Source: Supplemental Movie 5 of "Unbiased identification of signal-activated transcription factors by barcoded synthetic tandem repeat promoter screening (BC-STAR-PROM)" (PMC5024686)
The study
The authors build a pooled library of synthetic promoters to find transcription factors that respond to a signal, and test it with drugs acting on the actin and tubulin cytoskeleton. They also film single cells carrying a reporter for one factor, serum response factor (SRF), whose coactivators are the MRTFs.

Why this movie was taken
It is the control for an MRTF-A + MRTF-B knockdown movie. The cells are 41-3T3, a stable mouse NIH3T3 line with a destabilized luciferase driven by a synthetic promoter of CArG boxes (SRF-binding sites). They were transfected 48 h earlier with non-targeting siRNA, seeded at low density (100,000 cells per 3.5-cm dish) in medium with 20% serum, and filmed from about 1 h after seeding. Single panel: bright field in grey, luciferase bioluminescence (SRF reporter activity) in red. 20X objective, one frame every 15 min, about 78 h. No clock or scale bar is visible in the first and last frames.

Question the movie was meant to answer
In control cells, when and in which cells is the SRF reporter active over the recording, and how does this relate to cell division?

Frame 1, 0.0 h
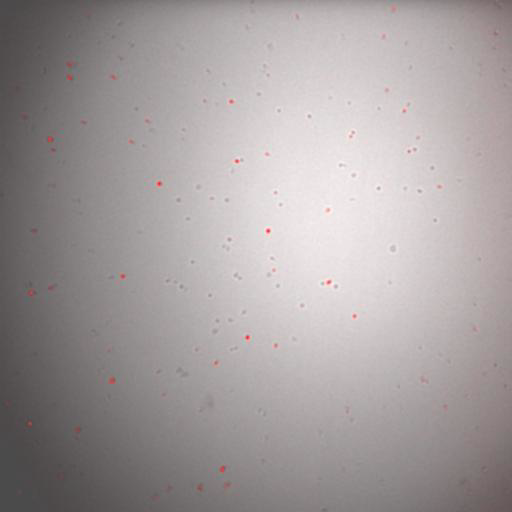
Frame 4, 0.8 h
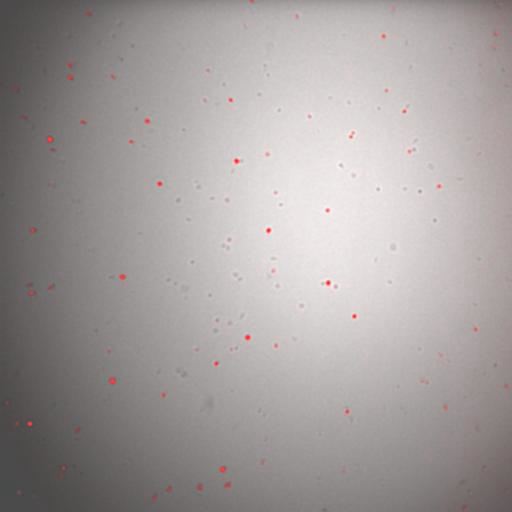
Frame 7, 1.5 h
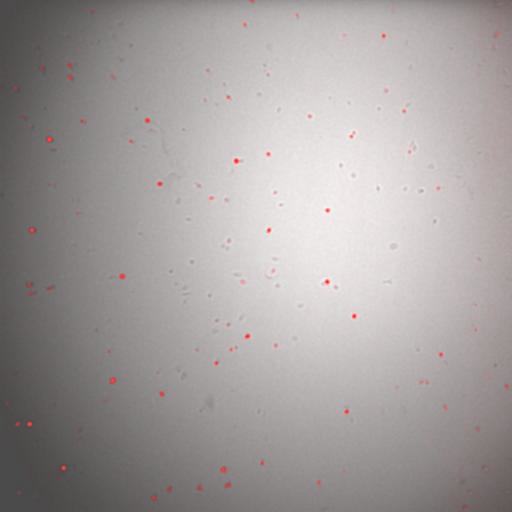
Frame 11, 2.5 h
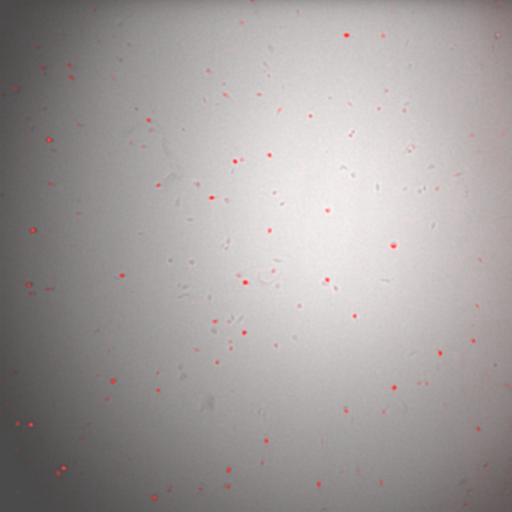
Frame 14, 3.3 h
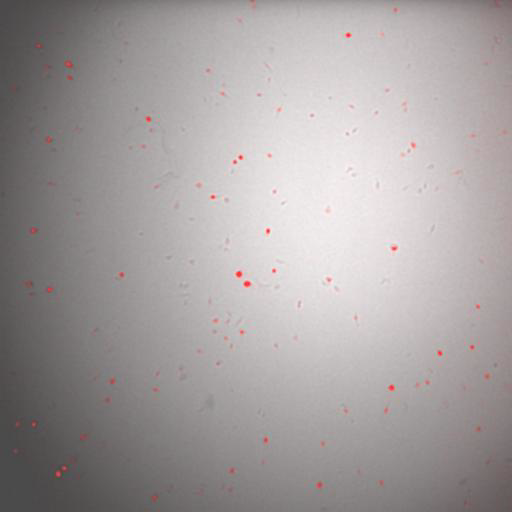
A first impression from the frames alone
The lag from division to an SRF pulse resembles the lag from seeding, with a silent window just after mitosis. Seeded fibroblasts switch on singly over the first hours and population light peaks near 4.5 h of recording, about 5.5 h after seeding. The traced daughters that light do so about 2 to 8.5 h after splitting; none of the 35 back-traced pulses began sooner. Daughters may therefore replay a smaller attachment response as they rebuild adhesions and F-actin, with a refractory interval after mitosis. The tension is that 19 of 35 pulses traced back to a division, against 3 of 18 dim cells, yet only about one daughter track in eight became bright. Division may set a permissive window without being the trigger. Counts and times come from the earlier by-eye tracking; the shared mechanism is inference.

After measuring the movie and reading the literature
SRF lights up hours after division, not like seeding
In two low-density movies of mouse fibroblasts a reporter of the gene regulator SRF tends to switch on about 4 to 7 hours after a nearby cell divides, as the source paper already shows, but the movies do not support the idea that daughter cells repeat the burst seen after plating, because that burst has no consistent delay from movie to movie.

The question is whether a fibroblast that has just divided, and must re-spread, repeats the SRF response of a fibroblast that has just been plated. The decisive tests cannot be run here: MRTF localisation, fixed spreading, serum-free plating and blind lineage tracking. The mechanism is therefore untested, and the by-eye counts (19/35, 3/18) are not reproduced.

The delay after division stands as an association in space and time. Light in movie 5 peaks at 4.5 h. Pairing 252 detected divisions with 184 late onsets gives 23 onsets at 4-7 h within 15 px, where shuffled division times give 11.8 (p<0.001). Movie 3, the independent test, gives 15 against 7.0 (p=0.003), and dense movie 4 a weak 67 against 50.5. A wider 2-9 h window is significant in most movie 5 settings but never in movie 3. The knockdown movie has too few pulses to judge.

The silent window is weak. Onsets at 0-2 h are below expectation in movie 5, significantly only at the tightest radius (0 against 3.9, p=0.01), and movie 4 has no gap. In movies 5 and 4 onsets are also depleted before division, though not in movie 3, so this is not clearly a post-mitotic state.

The seeding parallel fails on timing. It compares a population peak with single-cell onsets. In movie 5, 55 of 251 first-wave tracks are on within two frames and the rest start over hours, although track breaks may inflate that spread. Movies 3 and 4 are brightest in frame 1, and the authors' lumicycler trace peaks at about 2 h. Start stages differ too: 6% of measured cells are elongated at frame 1 of movie 5, 48% in movie 3. Red was present in 6 of 18 round spots at frame 5.

Some results favour the first reader. Spreading rises with light in movie 5 and precedes it in movie 6. Transcription mostly returns by 60 min after release from mitotic arrest, and this reporter rises within about an hour of plating, so shutdown and reporter delay explain at most the first hour or two. A later G1 step is needed, and adhesion is not excluded.

The source paper already reports the delay: Fig. 4C is flat at 1-2 h and high around 5-7 h after cytokinesis, and it attributes the first wave to serum, which fits SRF activation maximal 30 min after serum. Both waves need MRTFs, which cannot separate the readings. I score this low: the real part is published, and the new part is unsupported.

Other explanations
(a) Daughters replay the attachment response while rebuilding adhesions and F-actin. For: spreading and light rise together in movie 5, and spreading precedes light in movie 6; both waves fall with MRTF knockdown (Fig. 4D). Against: no consistent seeding delay, lit round cells. Shared MRTF dependence cannot discriminate. Not tested directly. 15%.
(b) A true refractory state after mitosis, beyond transcription shutdown and reporter delay. For: onsets below expectation at 0-2 h in movie 5 (0 against 3.9 at 10 px), and shutdown is too short to cover the full lag. Against: not significant at 15 or 22 px, absent in movie 4 (32 against 34.1), and the deficit precedes division in movies 5 and 4. 10%.
(c) The 4.5-h peak partly reflects assay warm-up or a different start stage. For: 63 to 110 red spots in the first hour; at frame 1 the elongated share is 6% in movie 5, 22% in movie 6, 48% in movie 3 and 44% in movie 4, so nominal time zero is not one stage. Against: the lumicycler also shows a real wave. A plausible contributor, compatible with the main account; not tested.
(d) Division and pulses coincide only through crowding or display artefact. Against: the shuffle keeps places and times, and the 4-7 h excess repeats in movie 3. For: effects shrink in wide windows in movie 3, and the overlays are display-scaled, with movie 6 visibly thresholded. 5%.

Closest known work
Nearest, opened: PMC5024686 (source). Same cells, same post-division delay; differs in attributing the first wave to serum and the pulse to G1/S. What is left as new is only the proposed parallel with seeding, which is not supported, and a pre-division deficit of onsets in 2 of 3 movies.
PMC12813672 (passages opened): MRTF-SRF and contractility are needed for efficient cell-cycle progression, and limited spreading slows proliferation; no post-mitotic pulse timing in the passages read.
PMC4018493 (passages opened): serum activates SRF through Rho-actin and MRTF, maximal at 30 min; no division axis.
PMC7328517 (passages opened): transcription is repressed in mitosis and reactivated in order on exit, mostly by 60 min after release; not SRF-specific.
PMC8767199 (abstract only): mitotic reset of YAP localisation in mouse embryos; different factor.
PMC6546827 (abstract only): beta2-integrin drives MRTF-A/SRF in dendritic cells; no division axis.
Eight searches returned no paper making the seeding/division comparison.

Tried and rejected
Whole-field red peak as the 'seeding lag': rejected, differs between movies and start stage. Event-triggered maximum red around divisions: dips near 2 h, rises at 5-8 h, only around the 2-SD limit of the shuffles, with similar swings before division. Wider radii and higher pulse thresholds: the 2-9 h excess stays positive in movie 5 but is not significant at 10 px or in several bright-pulse settings (p=0.06-0.21); in movie 3 it is not significant at any setting and turns negative at wide radii. The narrower 4-7 h bin was not re-run at those settings. Movie 6 as a negative control: 24 late pulses and a visibly harder red threshold. First division list included red blobs posing as mitoses; removed by red and contrast cuts, with final precision not counted.

